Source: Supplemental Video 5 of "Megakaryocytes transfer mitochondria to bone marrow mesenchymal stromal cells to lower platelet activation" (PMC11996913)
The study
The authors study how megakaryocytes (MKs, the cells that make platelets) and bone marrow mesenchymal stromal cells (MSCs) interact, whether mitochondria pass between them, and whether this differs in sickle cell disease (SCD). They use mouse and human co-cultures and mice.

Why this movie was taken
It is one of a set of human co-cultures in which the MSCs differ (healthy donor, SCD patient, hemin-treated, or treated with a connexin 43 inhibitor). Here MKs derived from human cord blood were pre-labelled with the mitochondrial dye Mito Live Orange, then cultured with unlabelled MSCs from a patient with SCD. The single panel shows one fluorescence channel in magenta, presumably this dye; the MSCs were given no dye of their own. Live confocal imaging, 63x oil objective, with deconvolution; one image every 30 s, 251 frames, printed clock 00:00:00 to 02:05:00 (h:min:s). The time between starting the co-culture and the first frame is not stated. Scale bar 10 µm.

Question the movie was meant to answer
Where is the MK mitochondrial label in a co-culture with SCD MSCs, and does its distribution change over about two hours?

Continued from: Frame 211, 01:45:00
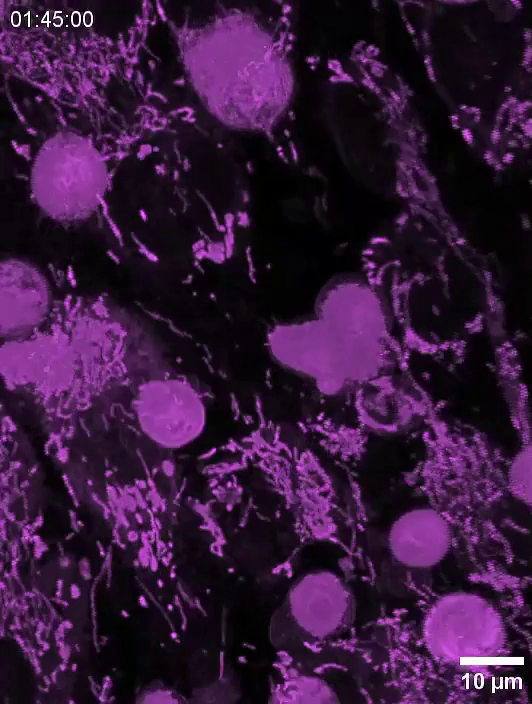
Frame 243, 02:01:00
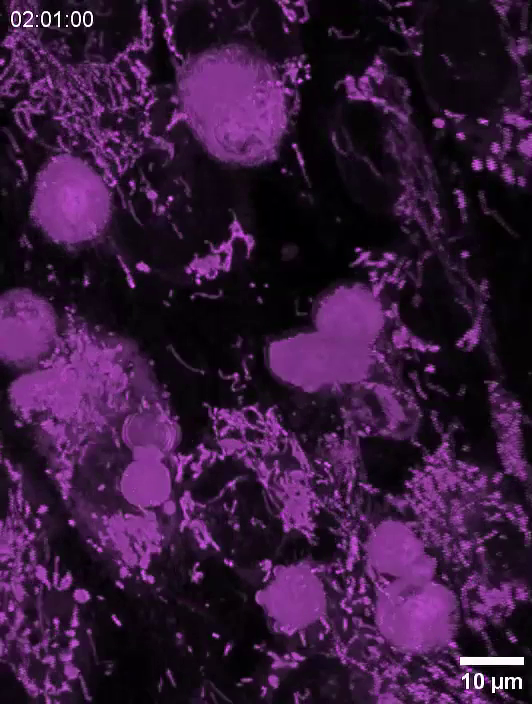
The left-hand labelled cell abruptly redistributes its bulk into two joined lobes. A single sphere of roughly 10.5 µm at 1:45:00 becomes two lobes within 30 s, about 9 and 7 µm across by 1:46:00, pinched at a neck. They swivel but stay attached through 2:01:00. Their combined volume roughly matches the original, so one cell constricting fits better than a second arrival. The speed favours a large bleb or herniation, with cell contents squeezed through a gap in the cortex: a cytokinetic furrow normally closes over minutes, and none was seen tightening. Without a DNA signal, late cytokinesis is not excluded. Unlike the brief doublet at 0:35:30, this one persists; nested arcs in the upper lobe suggest it wobbles during acquisition.

The two lower-right cells meet by 1:58:30 and press together, while the bottom cell draws in its dim bleb, leaving small knobs.

MSC mitochondria remodel unevenly: upper-right pieces become separate rounded bodies, suggesting fragmentation or swelling, while a long thread spans the lower nucleus. Left-side cells again shift about 4–5 µm and nearby threads about 3 µm the same way, fitting partly passive carriage. No labelled organelle visibly crosses into an MSC.

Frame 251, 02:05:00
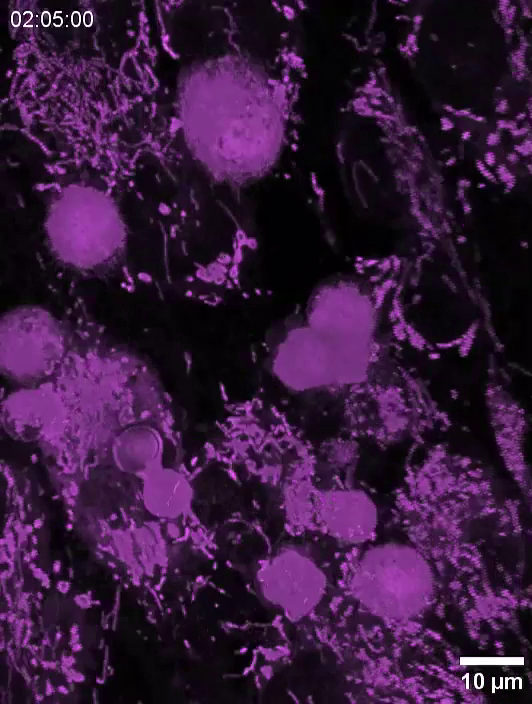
The megakaryocyte contact at lower right proves temporary. The pair stays pressed together until about 2:03:00, then the upper cell slides toward the mitochondria beside the lower MSC nucleus. Its last step covers roughly 4 µm in 30 s and opens a gap, and its neighbour shifts the same way, so drift or passive carriage probably contributes. It now abuts MSC mitochondria that were already there, so their contact does not show transfer.

The two-lobed cell still swivels around an intact neck, about 19 minutes after the lobes appeared. A neck that neither closes nor reopens fits a persistent herniation, or stalled cytokinesis, better than a passing bleb.

The granular ring beside the chain collapses into scattered puncta, so its proposed vacuole was transient or depended on focus.

By the end, MSC label lies mostly in resident-looking mitochondrial networks, while megakaryocytes remain brightly labelled. Gradual dye uptake explains the early rise most simply. Transfer before filming, or of small organelles, remains possible, but none is visibly resolved.

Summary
Labelled megakaryocytes settle, probe and slide over SCD MSCs, while the MSCs' mitochondria become labelled and change shape. At 00:00:00 nearly all label is in rounded megakaryocytes, with only faint MSC haze. From about 4 minutes, threads emerge around several MSC nuclei; by 24:30 they form extensive networks, which sharpen further by 45:00, and the rise levels off after about 1:10:00. The megakaryocytes drop out of saturation from about 28 minutes and fade to roughly half the display ceiling. Cells entering late are only slightly brighter than residents, so bleaching alone explains this poorly; dye loss is likely, though display scaling is unknown.

Some labelled cells extend lamellipodia (9–30 minutes) or blebs (from about 1 hour), but many displacements are fast or shared, fitting drift or carriage by the stromal layer. Contacts form and break without visible deposits, and apparent tethers mostly prove to be MSC threads already there.

MSC mitochondria lengthen and loop around 45–56 minutes, then in places shorten, curl and fragment from about 1:13:00. At 2:05:00 many MSC mitochondria appear about as bright as the megakaryocytes. Gradual uptake of leaked dye into resident mitochondria is the simplest explanation.

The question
Partly answered. Label starts mainly in megakaryocytes (00:00:00) and later also fills MSC mitochondrial networks (24:30, 45:00, 2:05:00), so its distribution clearly changes. The movie does not show how it moved. I saw no labelled organelle cross and no stable bridge. The gradual rise in several MSCs, including some not visibly touching labelled cells, favours dye leakage. In astrocyte–neuron cultures, mitochondrial dye reached recipient mitochondria even from conditioned medium, without mitochondria moving [PMC13030966]; in other cells, dye passed without mitochondria but needed contact [PMC10917768]. Transfer before filming, small-organelle transfer and contacts outside the focal plane remain possible. The study's companion movies with healthy, hemin-treated and Gap19-treated MSCs show the same gradual, network-wide labelling, so it is not special to SCD and is not abolished by this connexin 43 inhibitor; different display settings prevent comparing amounts. Conditioned medium from dyed megakaryocytes, or a genetically encoded mitochondrial tag, would separate dye from organelles.

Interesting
1. Some labelled cells hold separate, granular bodies (00:00:00, 45:00), and one formed a ring by about 1:42:30 that later broke up. This could mean swollen, fragmented mitochondria in stressed or dying cells, or simply less heavily dyed cells. Similar granular cells lie over healthy MSCs, so the state is not specific to SCD. Confidence is moderate for a distinct state and low for its cause. Annexin V, a membrane-potential dye and CD41 staining would test viability and identity.

2. MSC mitochondria fragment unevenly: the arch above the chain breaks by 1:13:00, and short rods, hooks and rings appear by 1:45:00. This suggests local fission or swelling, from stress, lost tension or light. Confidence is moderate, because focus varies. Unimaged controls, lower light doses, healthy MSCs and DRP1 inhibition would help.

3. A single sphere becomes two lobes joined by a neck within 30 s, at 1:45:30, and they persist to 2:05:00. The speed favours an extreme bleb or herniation over slow or stalled cytokinesis; failed cytokinesis would interest megakaryocyte biologists because these cells become polyploid. Confidence is low. Live DNA and RhoA or anillin markers, with longer imaging, would decide.

